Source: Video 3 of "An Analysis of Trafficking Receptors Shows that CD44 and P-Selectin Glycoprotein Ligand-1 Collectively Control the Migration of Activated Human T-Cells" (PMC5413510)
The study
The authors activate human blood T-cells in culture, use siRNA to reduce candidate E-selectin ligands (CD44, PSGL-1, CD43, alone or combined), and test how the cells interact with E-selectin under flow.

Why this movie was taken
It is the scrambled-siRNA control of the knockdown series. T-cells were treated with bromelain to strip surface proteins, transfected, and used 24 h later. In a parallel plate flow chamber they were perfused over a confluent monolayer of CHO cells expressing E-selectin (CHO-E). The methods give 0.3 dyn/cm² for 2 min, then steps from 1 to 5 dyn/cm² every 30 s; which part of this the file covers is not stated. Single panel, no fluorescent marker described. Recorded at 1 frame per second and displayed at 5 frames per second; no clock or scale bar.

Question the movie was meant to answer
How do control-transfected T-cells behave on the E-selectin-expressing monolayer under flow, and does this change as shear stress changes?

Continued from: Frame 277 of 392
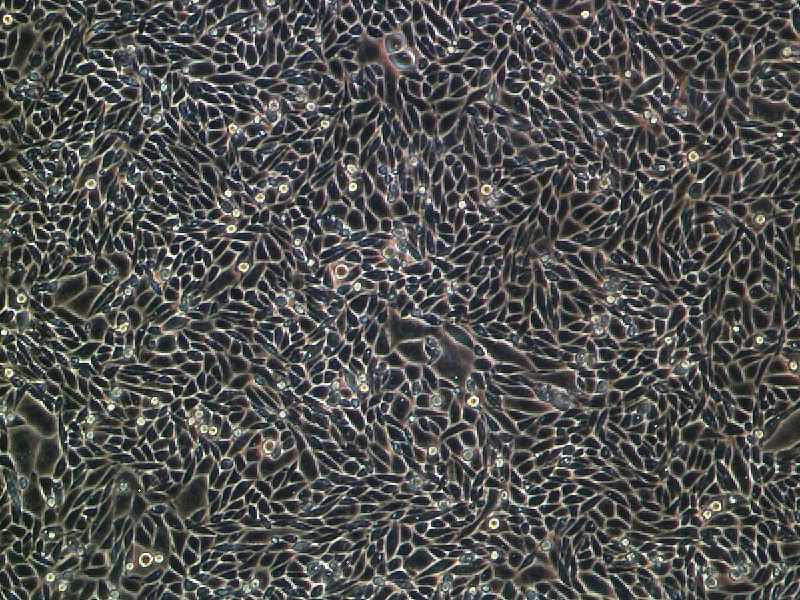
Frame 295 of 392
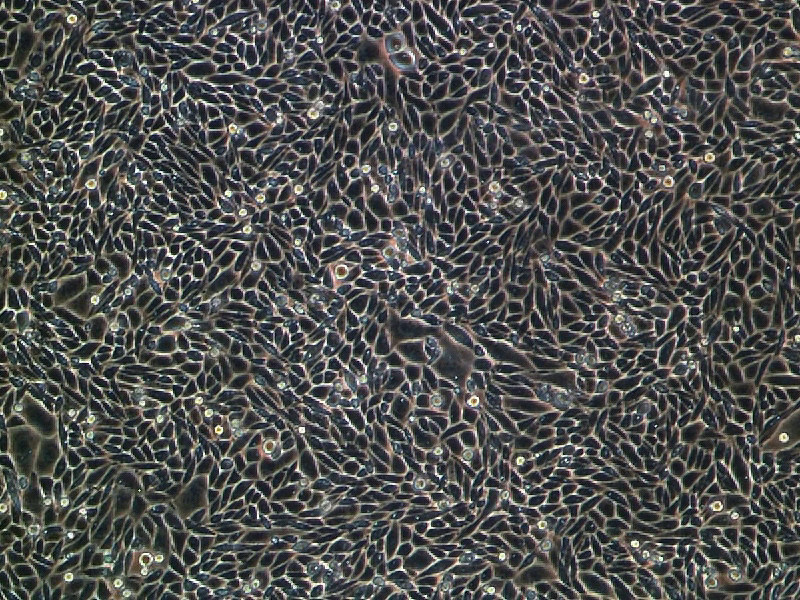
The T-cells hold a balance with the raised shear. Their speed stays about steady between two step times and the number held hardly changes, so the cells left on the E-selectin layer can carry this load.

One T-cell rolls at a fairly even pace over these 18 s, covering seven to eight diameters and crossing a large, flat CHO cell. A newcomer creeps over another such cell from about 286. Both suggest that these large cells display enough E-selectin to support continuous bond turnover, so a raised edge alone cannot explain the earlier slowing there.

The loose group sheds members downstream after 280, while its leading holder scarcely moves. Another T-cell rolls in from upstream, fastest around 283–286, then slows to a creep behind two held cells. This resembles earlier gathering: an E-selectin-rich patch is likely, but slowed flow near the held cells remains possible.

Passing cells have become rare, showing only as very long, faint smears that almost fade out by the end. Either the T-cell supply is ending or they now move too fast to register. Fewer passing cells would also leave fewer to replace any that let go.

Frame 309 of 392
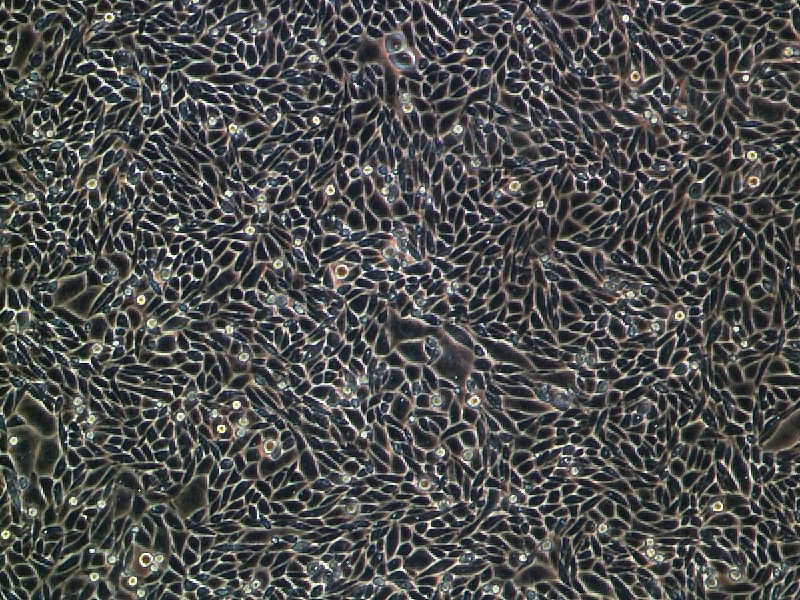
A fifth rise in shear, at frame 299, moves T-cells in separate parts of the layer together, and they settle back within about 8 s. Cells followed across it roll about half as fast again, although very few of the firmly held ones are set moving. One held until about 297 rolls six diameters by 309. Another covers about seven and slows almost level with a T-cell that had been ahead of it.

The braking is clearest in a cell leaving a large, flat CHO cell: it covers nearly two diameters in the first 2 s but little more than half a diameter in the last 5 s. A newcomer seen by 302 slows similarly. Another, on a large, flat CHO cell by 300, creeps less than one diameter in 9 s, supporting adhesion there. Such slowing under a raised load fits bonds accumulating faster than they break. Membrane tethers may help: on rolling neutrophils they carry load, and each one that breaks lets the cell jump forward (PMC4928115).

The number held scarcely changes. By now almost no passing cells can be seen, so the cells left on the layer are mostly ones already selected for strong grip.

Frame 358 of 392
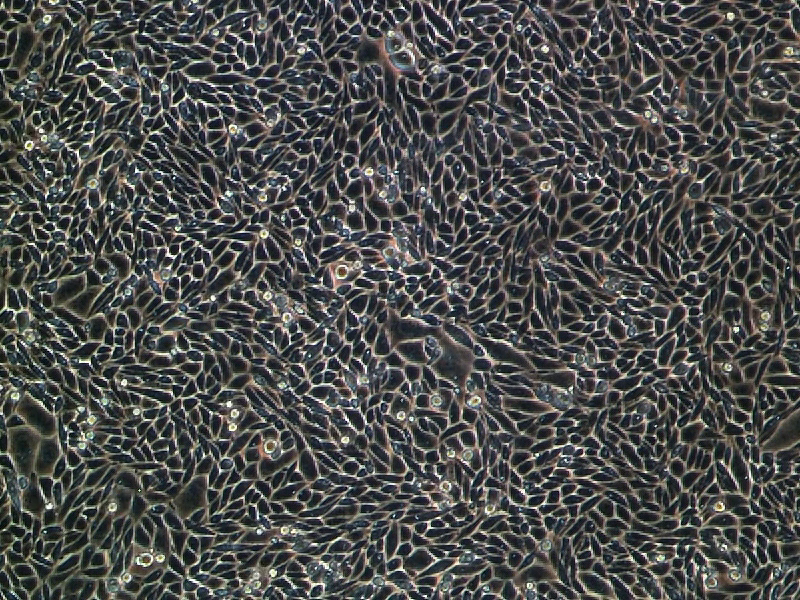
The T-cells meet another, gentler-looking rise in shear at frame 329. They quicken by roughly two fifths as a group, then drift back to slower rolling by 358, so the spread between runners and holders widens.

The runners show the response best. One enters from the upstream edge and covers about twenty diameters between 319 and 358; it is fastest around 329–339, near one diameter per second, then rolls at less than half that pace. Another creeps under two diameters from 309 to 329, then covers about eleven by 346 before slowing. A third rolls some fourteen diameters at a more even pace. Higher load probably breaks bonds sooner, while new ones form fast enough to keep these cells rolling and later to slow them.

Holders respond little: one moves only about a diameter in 49 s, a larger T-cell creeps about three, and few of the nearly still cells are freed at the step. The number held falls by about a seventh. With almost no passing cells left to replace losses, this decline reflects release more than failed capture, and those that stay are probably richer in ligand or on denser E-selectin.

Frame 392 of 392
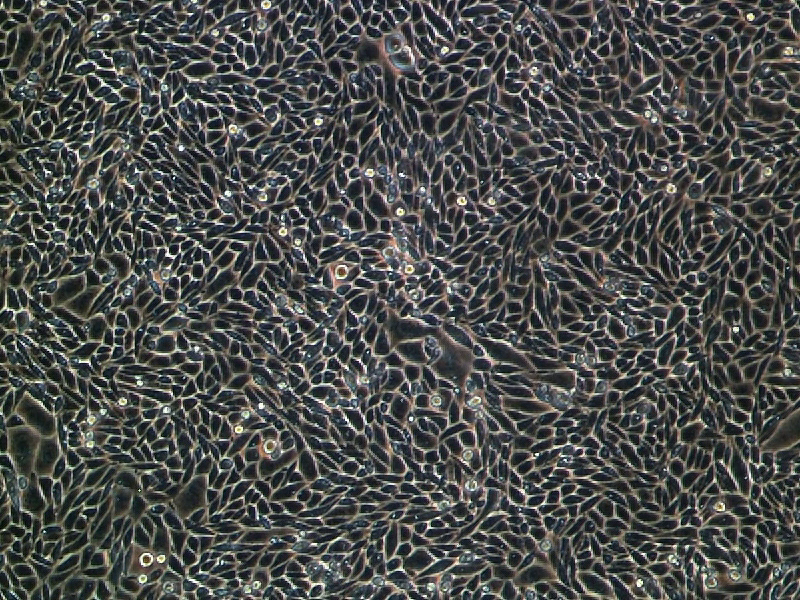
A last rise in shear at frame 359 costs the layer more T-cells, and near 389 the flow stops. At 359 the T-cells lurch, about two thirds of those followed moving faster, then fall back within some 3 s and slow further than on any earlier plateau of raised shear. The pair upstream of the large, flat CHO cells breaks up by 364 and several central cells are gone by 369; by 387 only about half of the peak number remains. About half of these barely move, so weakly bound cells have probably gone.

In a trio, one cell rolls about three diameters while its neighbour creeps less than one, and another slows to a near-halt. A bright cell beside rounded CHO cells at 386 is not newly caught: it rolled there from the haloed CHO cell upstream and had been hidden among them.

From 389 forward rolling ceases and most T-cells, held ones included, slip back upstream by about a tenth of a diameter while the CHO layer stays put. This shows they were under load. Stretched tethers or a cell body deformed by drag could both recoil in this way.

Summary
The CHO cells model inflamed endothelium: E-selectin on their surface binds sugars on T-cell glycoproteins, and short-lived bonds brake flowing cells. Times assume one frame per second.

Only a few small round cells crept on the layer before the T-cells arrived as a front at about 59 s. One was caught by 60 s, about sixty were held by 99 s and roughly 140 by 178 s, most of them barely moving. At 179 s, 120 s after the front, the whole population quickened within a second, and it did so again at 209, 239, 269, 299, 329 and 359 s. After most jumps, the cells that stayed slowed again. The first two jumps mobilised cells with little loss; from 239 s numbers fell, to about 70 by 387 s. Passing cells thinned out and could hardly be seen after about 300 s. From 389 s rolling stopped and most T-cells slipped slightly upstream, so flow had ended.

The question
The movie answers both halves. Scrambled-siRNA T-cells are captured at low shear (frames 60–178), roll unevenly, stop and restart, and are released one by one. Their behaviour also changes with shear. Seven synchronous jumps 30 s apart match the stepped protocol, and longer smears of passing cells from 209 and 239 s show independently that flow rose. Each rise speeds rolling by about 40–120% for a few seconds. About a quarter to two fifths of nearly still cells start to move at the first three steps, but few at the next three, and about half of the peak population still holds at the end.

No flow readout assigns a shear value to each plateau: there are seven rises, more than the listed 1–5 dyn/cm² steps would give. Late losses also reflect the missing supply of passing cells. With no knockdown or blocked-selectin comparison here, the movie cannot show which ligand acts, or prove that E-selectin alone holds the cells.

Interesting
1. Rolling slows while shear stays high. In the 20 s after each step the same cells lose roughly a tenth to almost half of their speed. They may add bonds, find E-selectin-rich patches or anchor by membrane tethers, which carry load on rolling neutrophils (PMC4928115). I am confident in the slowing, not its cause. Test with labelled membranes, or with steps on an even E-selectin surface.

2. T-cells recoil by about a tenth of a diameter when flow stops, held cells included. Retracting tethers or relaxing cell bodies could do this. I am confident that the shift is real, since the CHO layer stays put. Test by filming the stop at high speed and magnification.

3. A few T-cells hardly yield, and neighbours release separately (223–249). At least one cell followed from 135 to 392 s moves only about two diameters through all seven steps. Such cells may have many ligands or use integrins as well. I am moderately sure. Test by blocking E-selectin or integrins, and by labelling live T-cells with a non-blocking ligand antibody.

